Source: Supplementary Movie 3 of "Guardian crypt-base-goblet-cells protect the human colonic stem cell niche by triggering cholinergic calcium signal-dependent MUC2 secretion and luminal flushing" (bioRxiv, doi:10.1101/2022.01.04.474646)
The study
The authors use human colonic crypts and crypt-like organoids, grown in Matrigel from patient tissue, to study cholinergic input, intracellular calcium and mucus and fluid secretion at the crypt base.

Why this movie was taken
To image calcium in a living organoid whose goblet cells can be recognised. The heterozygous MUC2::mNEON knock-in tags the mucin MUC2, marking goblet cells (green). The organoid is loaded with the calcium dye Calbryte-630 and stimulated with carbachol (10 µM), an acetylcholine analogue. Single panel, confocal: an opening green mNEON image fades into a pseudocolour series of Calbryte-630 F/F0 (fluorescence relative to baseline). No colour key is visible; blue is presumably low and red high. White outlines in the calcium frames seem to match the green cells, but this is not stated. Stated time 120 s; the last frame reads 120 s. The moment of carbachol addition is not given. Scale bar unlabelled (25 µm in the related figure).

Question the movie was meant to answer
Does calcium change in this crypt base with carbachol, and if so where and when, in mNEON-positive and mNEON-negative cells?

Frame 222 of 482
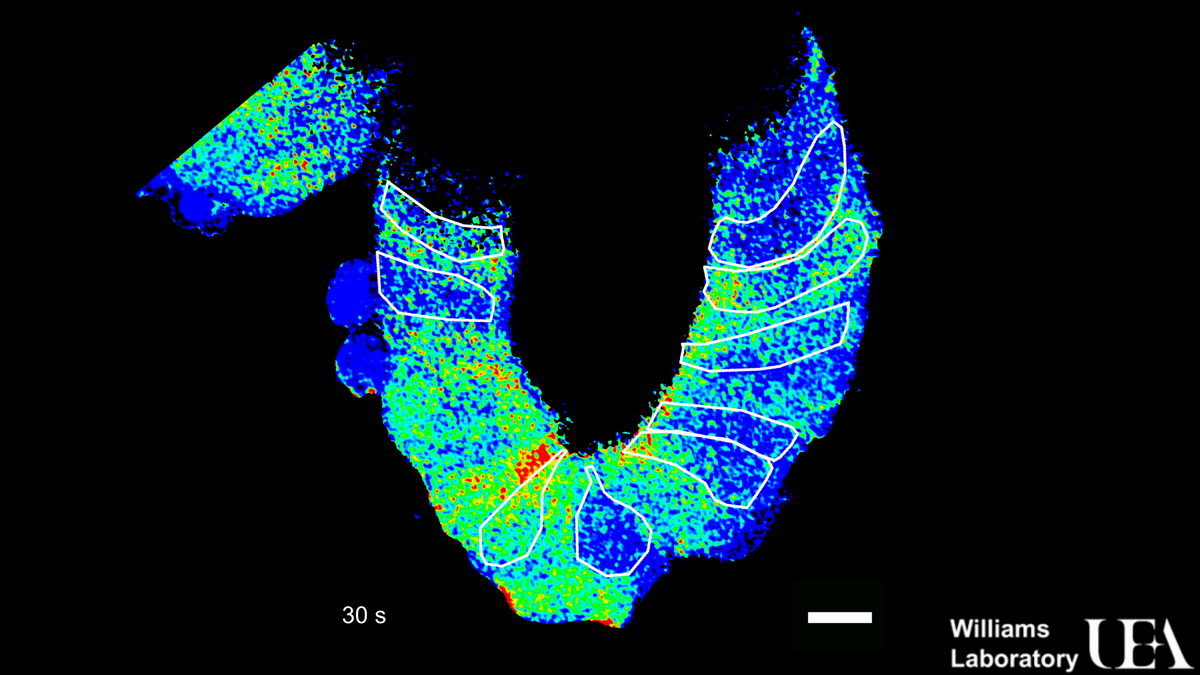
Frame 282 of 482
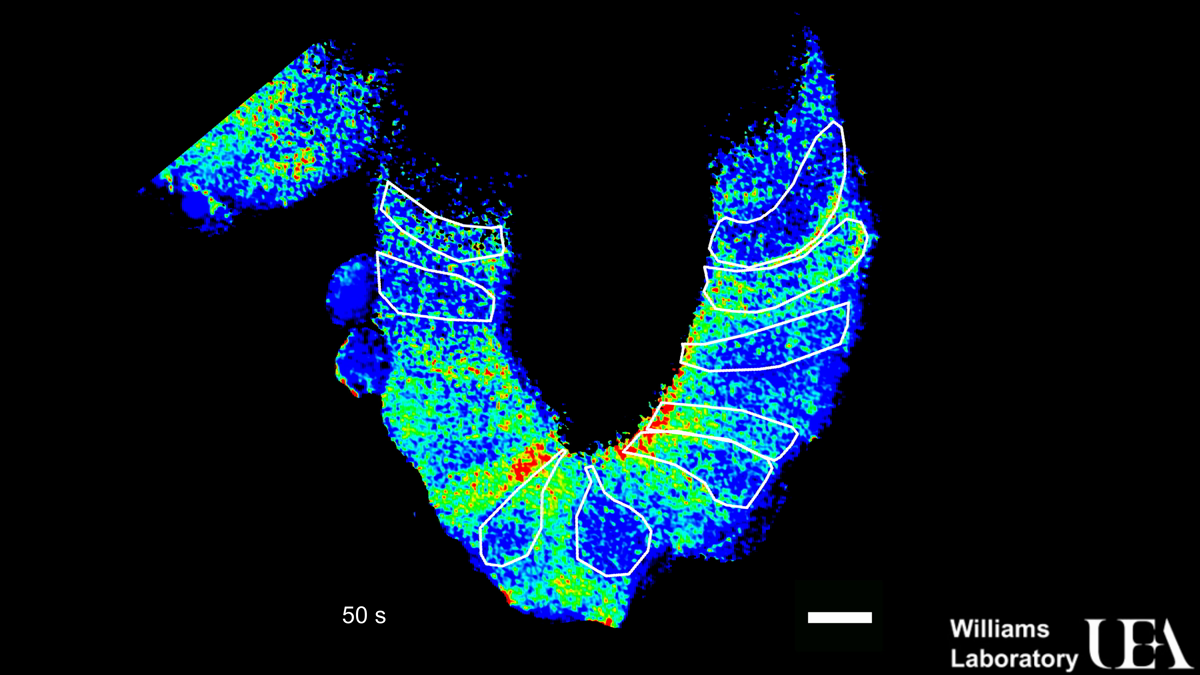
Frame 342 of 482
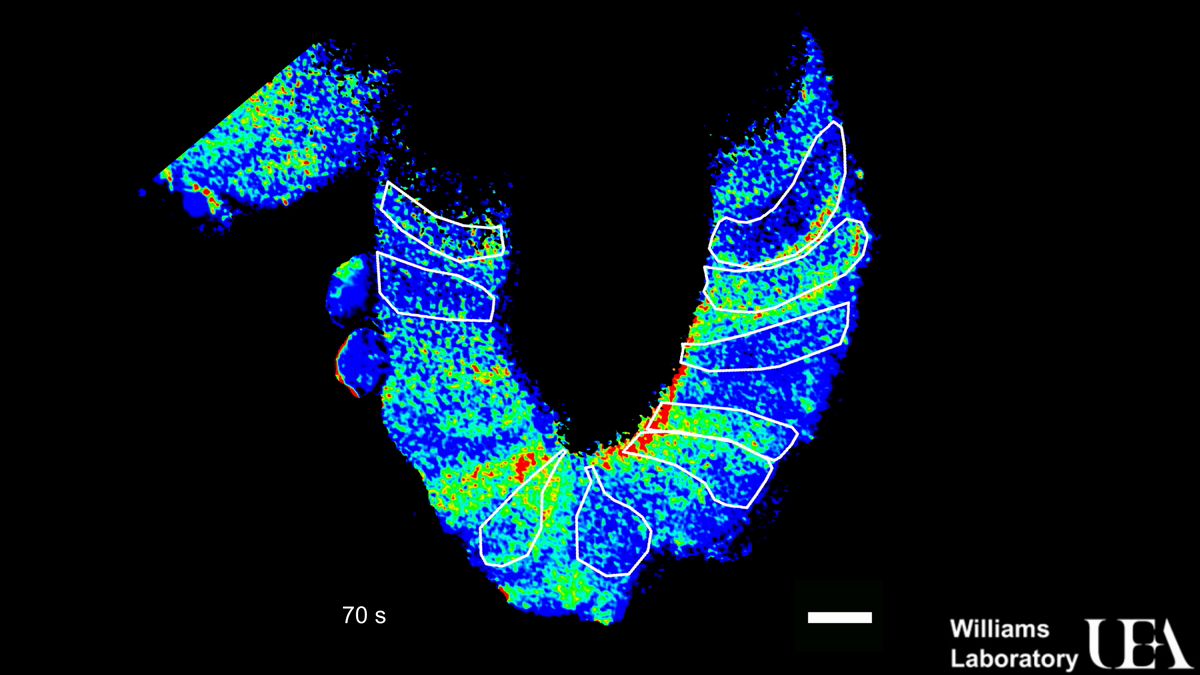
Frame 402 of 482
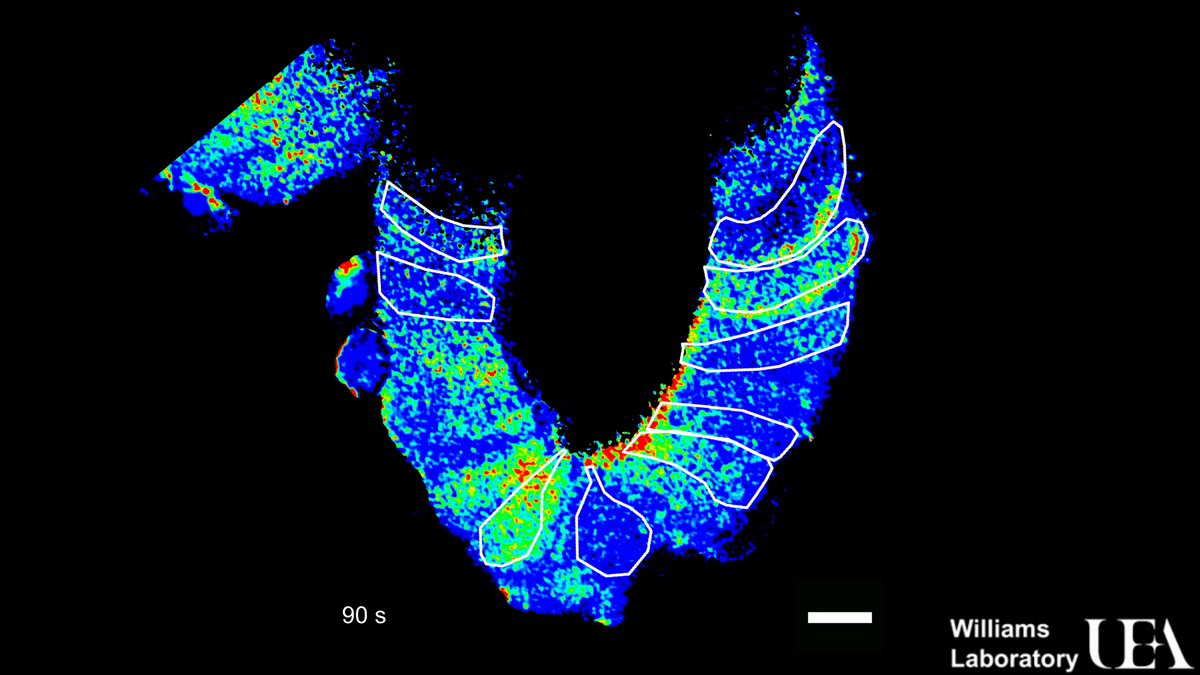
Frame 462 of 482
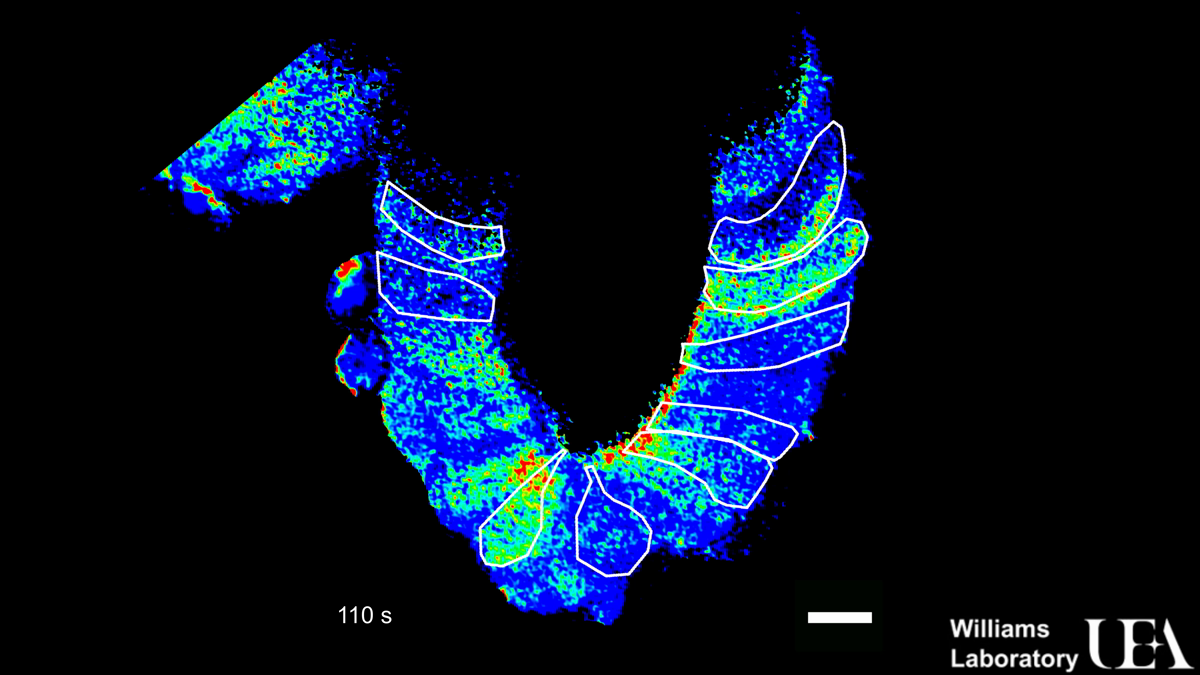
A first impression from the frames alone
One full-height wedge beside a goblet cell keeps its calcium signal while the rest of the mucin-poor base decays. Seen: the crypt tip and the strip between the basal goblet cells respond early and fall close to baseline. This wedge stays high to the end, with a lumenal hotspot that flickers but never clears and with fairly sharp side borders. Neighbouring tissue was bathed in the same carbachol and carries the same dye, so bath washout or bleaching alone does not explain the contrast. Inference: it could be one or a few cells of a distinct type or state, for example with sustained calcium entry, more muscarinic receptor or less desensitisation. Secretory, tuft-like or immature goblet cells are candidates. Its lumenal part overlaps mNEON outside the outline, so it may itself be a goblet cell.

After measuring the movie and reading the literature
A gut-crypt strip stays calcium-high as neighbours fade
After carbachol, the lumen-facing part of one strip in one human colon organoid keeps a high, flickering calcium signal for two minutes while the tissue beside it fades; it is not the only place that does so, and much of it overlaps mucin label, so it may simply be a goblet cell not fully outlined.

This is one wedge in one organoid, and the decisive tests cannot be run on the movie: there is no raw fluorescence, membrane label or cell-type stain. What can be asked is whether the wedge really keeps its signal while its neighbours let go.

It does in part. On a decoded colour scale its lumenal and middle parts end at 93-101% of their early response. The strip between the two basal goblet cells ends at 21-28%, the inner tip at 27%, and the tissue directly above at 14%. The basal third of the wedge falls to 54%, so it is not full height. Nor is it the only holdout: 12 of 61 strongly responding tiles retain at least 90%, four of them in the wedge, three beside it in or at the outlined goblet cell, and five elsewhere, where baselines are noisier.

Could this be an artefact? The tip edge and the neighbouring goblet-cell footprint move about 10 pixels, and the Methods mention no registration. The hotspot itself stays within 4 pixels, its baseline noise does not suggest a dim patch, and rigid jitter does not explain its flicker. Fading is not only retreat, since the strip interior falls too. Bleaching or dye loss may exaggerate it: in ratiometric Fura-2 of a native crypt the base does not decay over 120 s (Fig. 2a). The fading of the neighbours therefore needs explaining as much as the persistence of the wedge.

Is it a separate cell? It fluctuates separately from the goblet cell beside it, and neighbouring wedge segments fluctuate together. But the lumenal and basal ends do not at zero lag, and the basal end follows the tissue above, so two cells are possible. I first took its 4 s rhythm as a signature. A whole-tissue check went against that: 28 of 308 tiles are rhythmic, only two of them in the wedge, many on the opposite wall share its pace, and the wedge slows with time.

What it is remains inference. Most of the hotspot lies on mNEON signal outside the outline, so an incompletely outlined goblet cell is the plainest reading. Cause is untested. Calcium-free medium did not significantly reduce the crypt-base peak (Fig. 3e), which does not address a two-minute plateau.

The paper does not report it: Supplementary Fig. 7 stops at 37 s. Unequal calcium dynamics between neighbouring gut cells are known in the fly. Verdict: real in part, ordinary in kind, unreplicated.

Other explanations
(a) Displaced bright cell over a dim baseline position, about 10%. Against: baseline temporal noise, higher where F0 is low, is 0.07-0.09 in the wedge, like the tip (0.08), against 0.145 at the right lumenal rim and 0.26 in the upper right wall; the hotspot ridge and border move 4 px or less. For: no raw F; tip edge and goblet footprint move about 10 px.
(b) The neighbours' decay is the artefact (bleaching, dye loss, tissue leaving the plane), about 15% as main cause. For: ratiometric Fura-2 does not decay over 120 s in a native crypt (Movie 1; Fig. 2a); the tip edge retreats and turns black. Against: the strip falls along its length, well inside the edge; uniform bleaching would spare no wedge.
(c) Spill-over or segmentation error from the pulsing goblet cell, about 10%. For: the mNEON theca crosses the outline, and 3 of the 12 retaining tiles are in or at that cell. Against: nearly separate footprints.
(d) Rare type such as a tuft cell, about 5%: no marker, and mNEON overlap argues for goblet.

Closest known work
Nearest: PMC9450890 (opened): in the fly intestine ex vivo, different cell types of one epithelium have independently paced calcium oscillations. Same: unequal calcium dynamics between neighbours. Differs: fly, no carbachol, cell types marked. What is left as new here is only an instance: unequal decay of a carbachol response in one human colon organoid.
- Source preprint 10.1101/2022.01.04.474646 (text searched, four figures viewed): same movie; sustained base response in Fura-2; no unequal decay.
- PMC6167051 (opened): spontaneous ryanodine-dependent oscillations in human HT29-18N2 goblet-like cells; a cell line, unstimulated, compared with ATP.
- PMC11082751 (opened): cell-sized Fura-2 regions in mouse small-intestinal organoids given carbachol; passages read do not compare decay between cells.
- PMC6949263 (not opened, abstract opening only): Prox1-positive cells as primary sensors of cholinergic signals in mouse; a lead only.
The searches found no paper on one cell holding a carbachol plateau beside decaying neighbours at the human crypt base; the index is partial.

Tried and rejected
- A 4 s rhythm as the wedge's signature: rejected on re-checking. 28 of 308 tiles are rhythmic, mostly on the right wall, many at the same 0.255 Hz, and the wedge slows with time.
- Lumen-to-base travel: lag +1 s gives r 0.41, but with about 4 images per cycle direction is ambiguous.
- Global flicker: fluctuation SD 0.023 against 0.32 in the hotspot; regressing it out changes little.
- Rigid jitter: rejected.
- Goblet spill-over as main cause: rejected.
- Dim-baseline displacement: not supported, but the noise proxy is indirect.
- Tip decay as edge movement only: rejected.
- Scale-bar measurement failed (it merged with the logo), so sizes stay in pixels.
- Movie 2 as a replicate: too short.

